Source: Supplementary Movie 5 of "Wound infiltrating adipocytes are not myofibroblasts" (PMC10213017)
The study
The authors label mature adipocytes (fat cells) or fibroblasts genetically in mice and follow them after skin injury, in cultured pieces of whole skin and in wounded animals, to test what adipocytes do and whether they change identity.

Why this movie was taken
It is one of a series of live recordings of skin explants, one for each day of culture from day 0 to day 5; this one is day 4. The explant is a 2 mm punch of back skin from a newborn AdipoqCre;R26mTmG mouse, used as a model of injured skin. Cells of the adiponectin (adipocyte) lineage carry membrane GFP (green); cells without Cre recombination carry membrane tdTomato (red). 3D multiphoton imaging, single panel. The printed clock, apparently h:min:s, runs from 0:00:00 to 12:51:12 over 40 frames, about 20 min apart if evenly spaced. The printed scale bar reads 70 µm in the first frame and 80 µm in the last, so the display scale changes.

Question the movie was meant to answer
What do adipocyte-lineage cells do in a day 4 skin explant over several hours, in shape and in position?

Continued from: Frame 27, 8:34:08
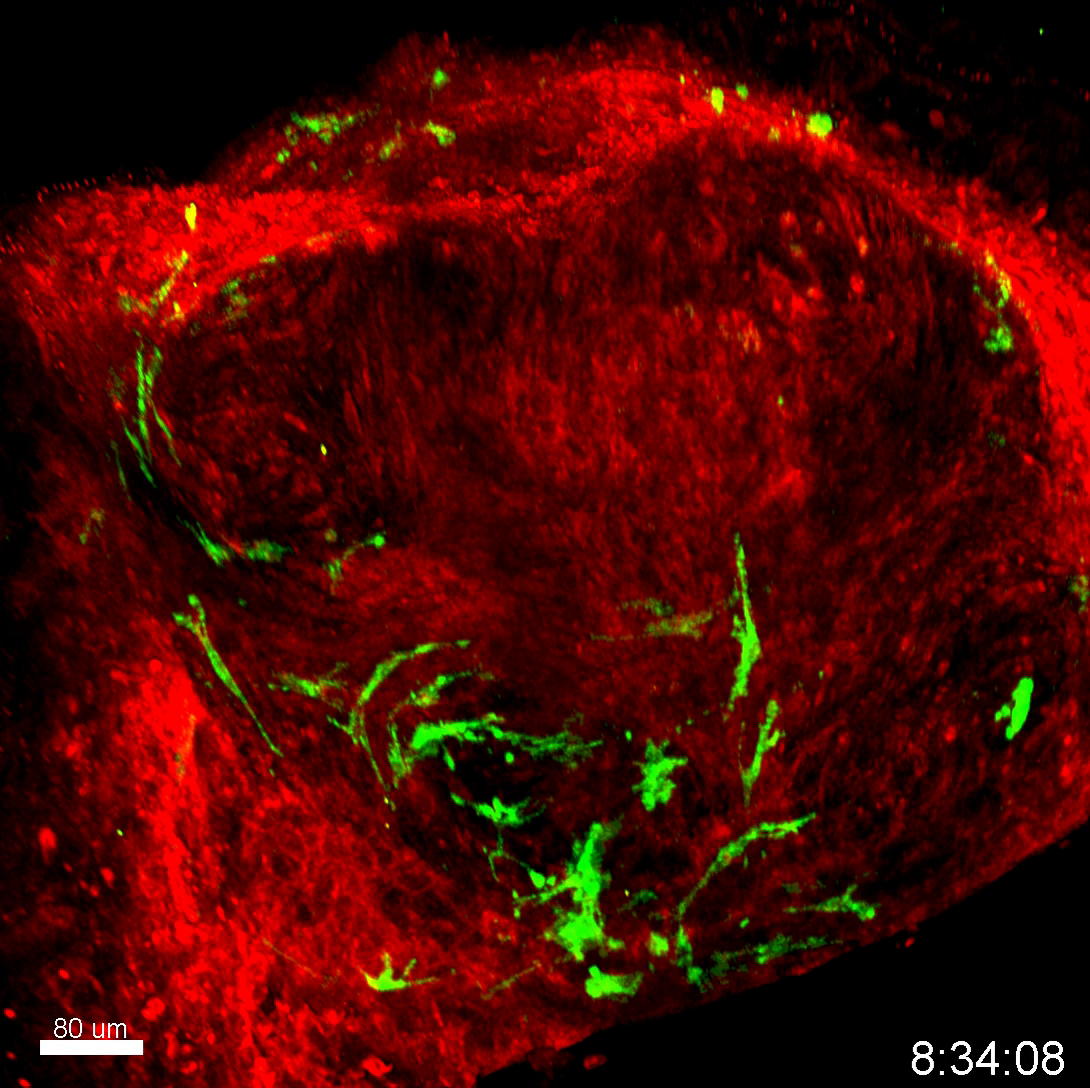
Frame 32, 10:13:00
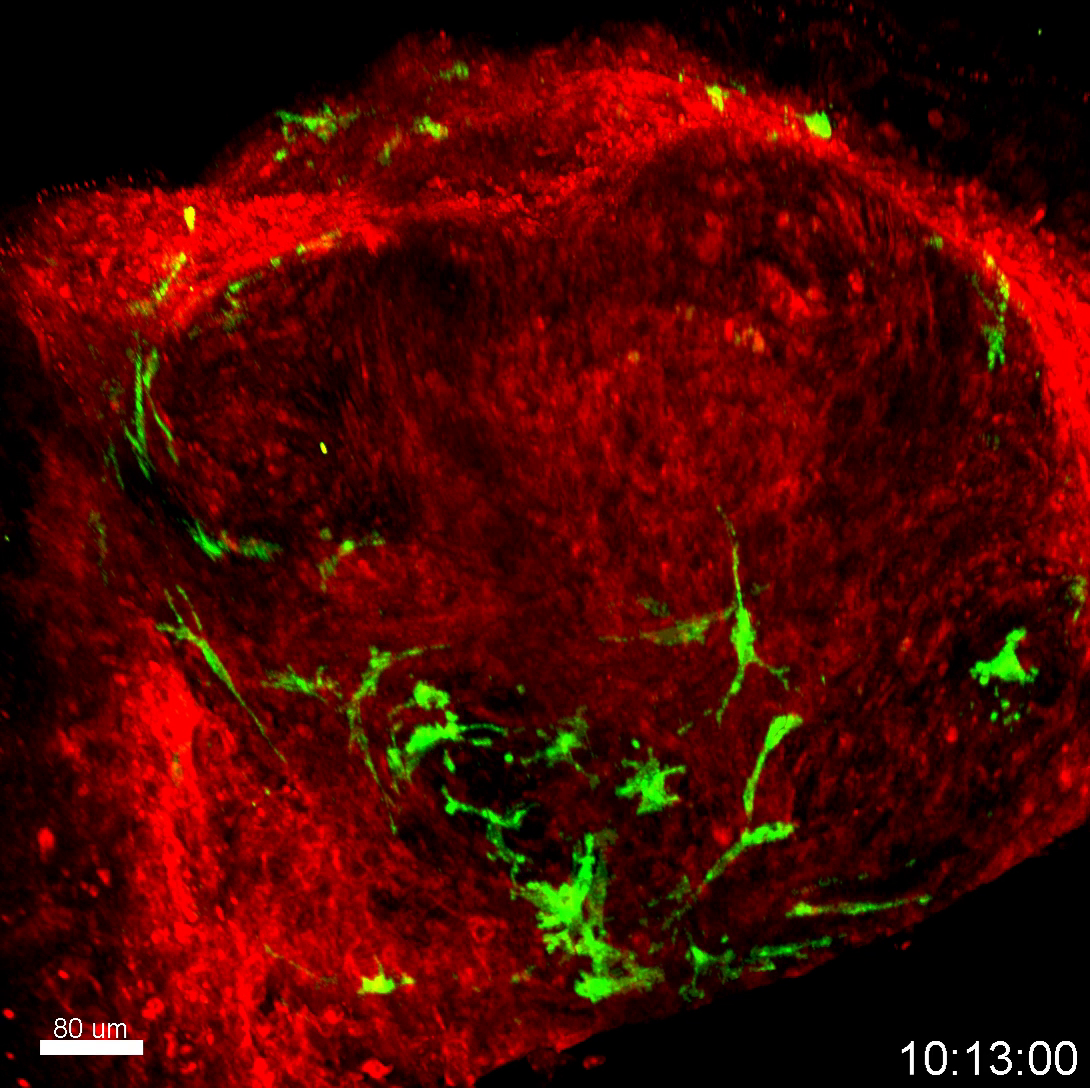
The adipocyte-lineage cells mostly keep cycling in place, but the isolated cell now takes its largest step so far. It spreads short lobes in several directions, then shifts its bulk about 35 µm while the surrounding tdTomato tissue stays put. Rounded GFP-positive pieces remain where its body had been, appearing as it moves. The larger ones look 7–9 µm across, so they are probably retracted lobe tips or torn rear membrane, although thin links at another depth could look the same.

Elsewhere, extension and withdrawal alternate. A spindle near the explant edge contracts to about 45 µm within 40 minutes, then stretches to roughly 110 µm over the next hour, parallel to the edge. That again is near 1 µm/min, suggesting guidance by aligned matrix. The stout cell advances its tip, then draws it in and gathers its bulk into a club, while the large branched cell lengthens upward and forks below.

The central spindle's far part now stands apart as a small star-shaped body, so that spindle may have been two overlapping cells.

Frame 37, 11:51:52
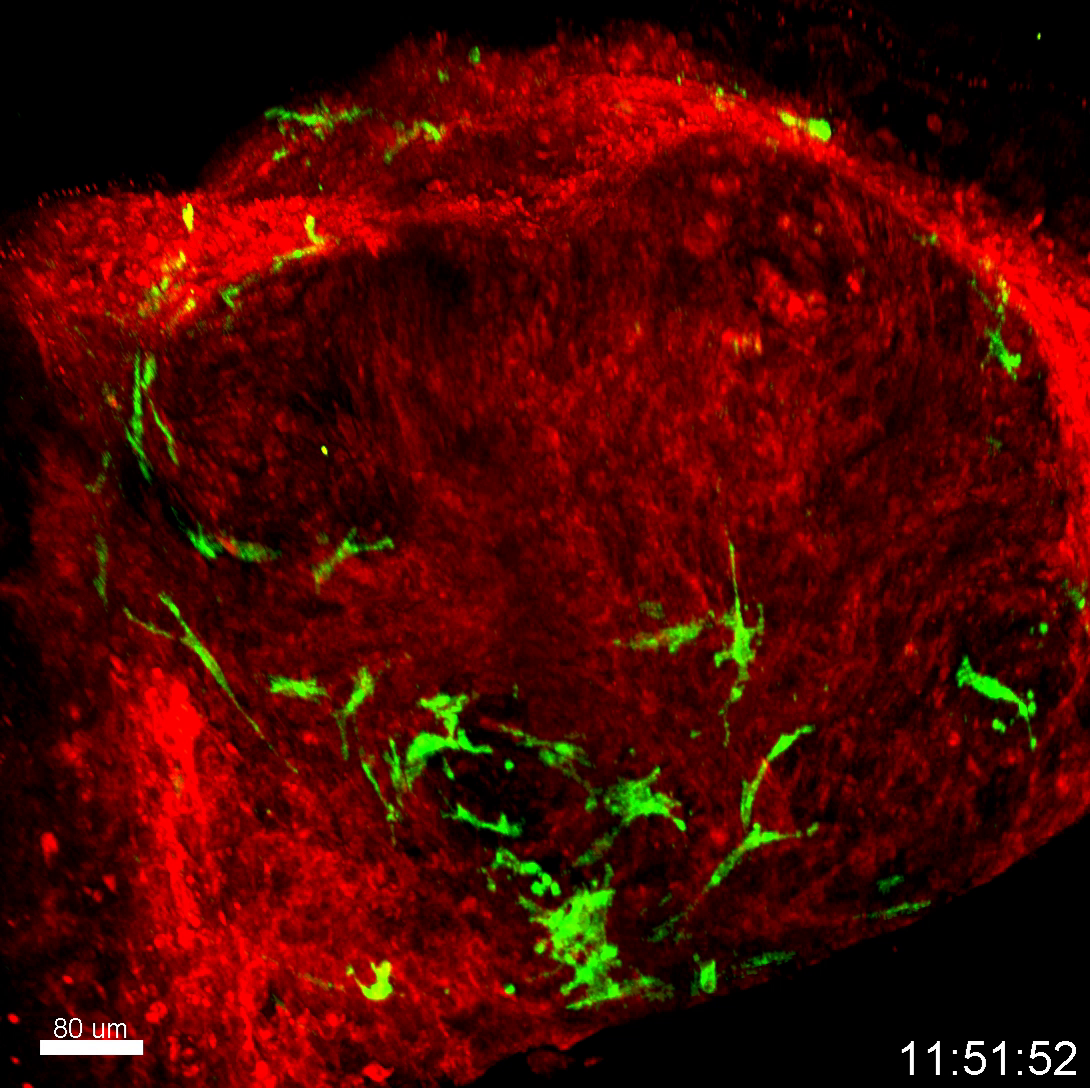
The adipocyte-lineage cells keep remodelling without sustained travel, and the isolated cell undoes most of its earlier step. It first draws one lobe into a thin thread ending in a knob; within 20 minutes the thread beads and the knob stays behind while the cell pulls away. This shows directly how retraction leaves membrane, and the knob persists for the rest of the interval, as do remnants of the earlier pieces. The body then moves back by about 25 µm within an hour and stretches into a spindle of about 80 µm, counting a thin tail beside those pieces. Its polarity therefore reorients rather than persisting.

Near the explant edge, the crowded column keeps its upward arm for about an hour, then withdraws it and gathers into a broad, ragged mass, probably through actomyosin contraction. An edge spindle thins and loses its inner end while its outer tip stays nearly fixed; rear retraction fits, but its dimming may also mean it is leaving the imaged depth.

Along the tdTomato-poor gap, a chain separates into a smooth spindle and a beaded body. The small star-shaped cell stretches along the gap's margin toward its spiky neighbour, so contacts are still being exchanged.

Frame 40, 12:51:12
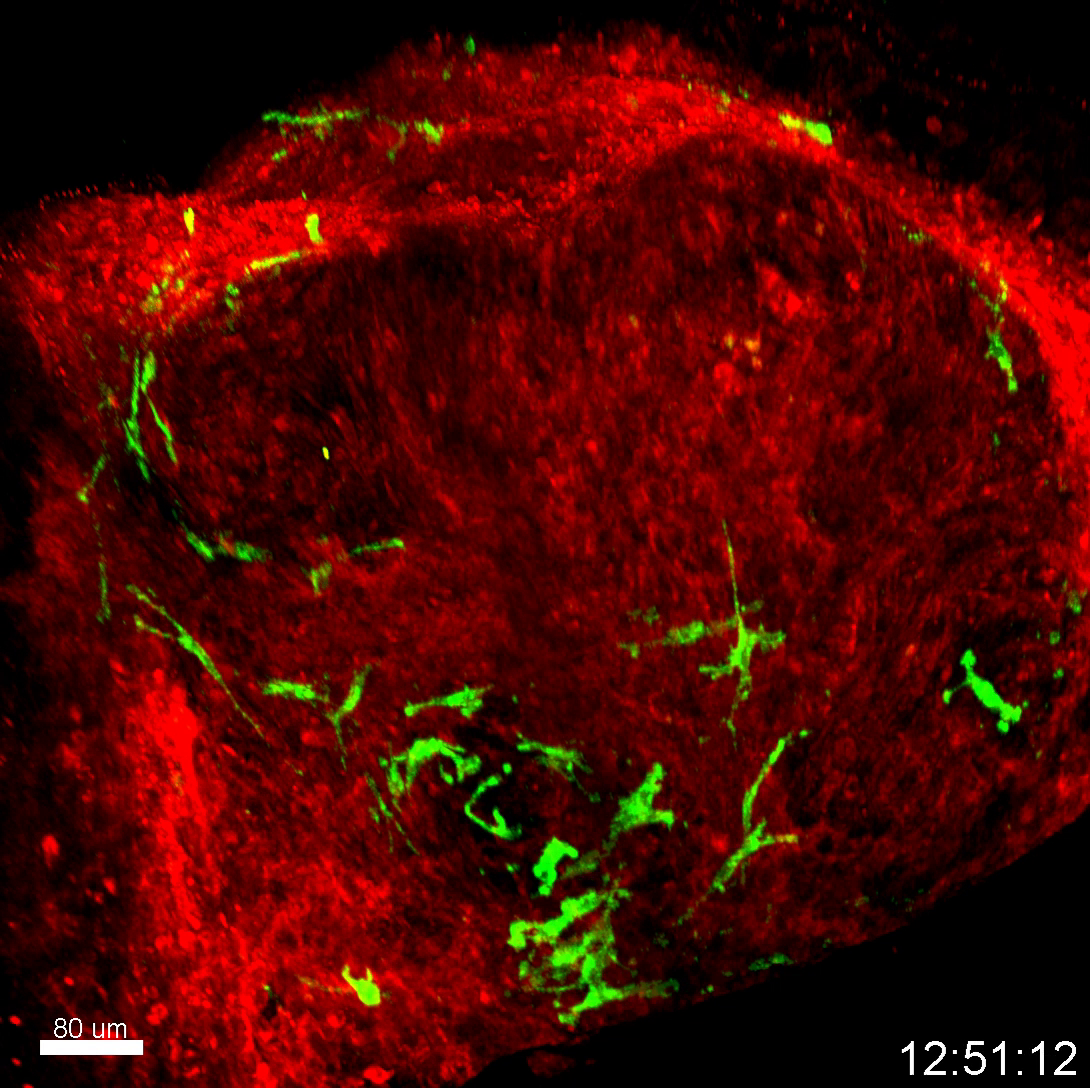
The adipocyte-lineage cells end the recording as they began: spindle-shaped or branched, changing outline from one 20-minute frame to the next, with little net travel. Around the tdTomato-poor gap, the smooth spindle grows an arm of roughly 40 µm over the hour and curls into a hook, probably following matrix at the gap's border. Above it, a forked cell lets go of its neighbour within 20 minutes and straightens into a spindle, while the spiky cell across the gap draws in side prongs and polarises. The beaded body gathers into a compact cell over 40 minutes, then elongates on a new axis, so its beading was reversible remodelling, not break-up.

The ragged mass opens step by step over the hour into crossing strands, favouring several overlapping cells over fusion; a strand at its base runs about 100 µm along the explant edge after 20 minutes, then largely withdraws. The isolated cell shortens its tail into a thick bar without moving off.

Over nearly 13 hours, no cell visibly rounds up around lipid, so the elongated, motile form is stable on this timescale. The change of shape came before this recording. Whether identity changed with it is not shown: shape and a lineage mark report neither adipocyte nor fibroblast gene expression.

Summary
Adipocyte-lineage cells, marked permanently by membrane GFP, behave like motile, elongated cells that probe injured tissue without leaving it. At 0:00 they are already spindle-shaped or branched, with no clear lipid-filled form. By 1:38 they are pulling in and reshaping processes while their bodies stay among the same neighbours. From 3:17 to 5:16 some polarise and meet end to end, but by 6:55 several contacts have come apart. Arms extend at about 1 µm/min on average, nearly 2 at best, and can retract at 2–2.5 µm/min or more, as the branched cell shows before 1:38 and the isolated cell between 5:16 and 8:34. The isolated cell then shifts about 35 µm by 10:13, leaving rounded GFP-positive pieces, but comes back by about 25 µm before 11:51. At 12:51 crowded cells separate into strands, and others hook around or elongate beside the tdTomato-poor gap. Actin protrusion, adhesion and actomyosin contraction probably drive these cycles, with matrix guiding direction. The enclosing tdTomato tissue keeps its layout, but draws in by 2–3% during the first 3:17, mostly by 1:38, and creeps slowly afterwards; the apparent 10% shrinkage at 3:37 is only the display scale.

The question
The movie answers this partly. The shape answer is clear: day 4 adipocyte-lineage cells are elongated or branched and change outline within 20 minutes to an hour, switching between spindle, lobed and compact forms (compare 3:17, 6:55, 10:13 and 12:51). The position answer is mostly clear. Many cells stay in the same neighbourhood, the isolated cell shifts by 25–35 µm at a time, and I see no sustained or collective migration beyond the shared tissue movement. The isolated cell shows both its local step and its return (6:55, 10:13, 11:51). In the series' nuclear-tracking movie of day 4–5, a different explant, adipocyte-lineage nuclei likewise move inward together for the first few hours, then take short steps with little shared direction. Overlap in depth and cells leaving the volume, especially the spindles near the explant edge, make some identities uncertain. In the series, GFP cells are rounded and packed on day 0 and elongated by day 3, so the shape change precedes this recording. One explant at one day cannot show whether adipocyte identity is kept or lost, or fibroblast gene expression.

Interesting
First, the isolated cell leaves rounded GFP-positive pieces as it shifts (10:13), and soon afterwards a thin thread from it breaks and leaves its knob behind (before 11:51). Retraction therefore sheds or strands membrane. The larger pieces look 7–9 µm across, above the 0.5–3 µm reported for migrasomes (PMC9786993), though image blur enlarges them. I am confident of the pieces, unsure of their nature. Tetraspanin-4 labelling and faster, deeper imaging would test this.

Second, arms can retract somewhat faster than they extend, and contacts are brief. Cells may be sampling matrix and neighbours, with failed adhesion ending each probe. The rates come mainly from two cells sampled every 20 minutes, so confidence is moderate. Tracking many arms with and without myosin II or integrin inhibition would test it.

Third, many GFP cells lie around the tdTomato-poor gap. It looks smaller by 12:51 than at 3:57, its darkest area falling by about half, but the tissue beside it brightens by about 40% and, relative to that, the dark area does not clearly shrink. Closure is therefore unproven, and the lineage cells may simply mark former fat. Volumetric measurement with collagen second-harmonic imaging, lipid staining and comparison with earlier days would help.

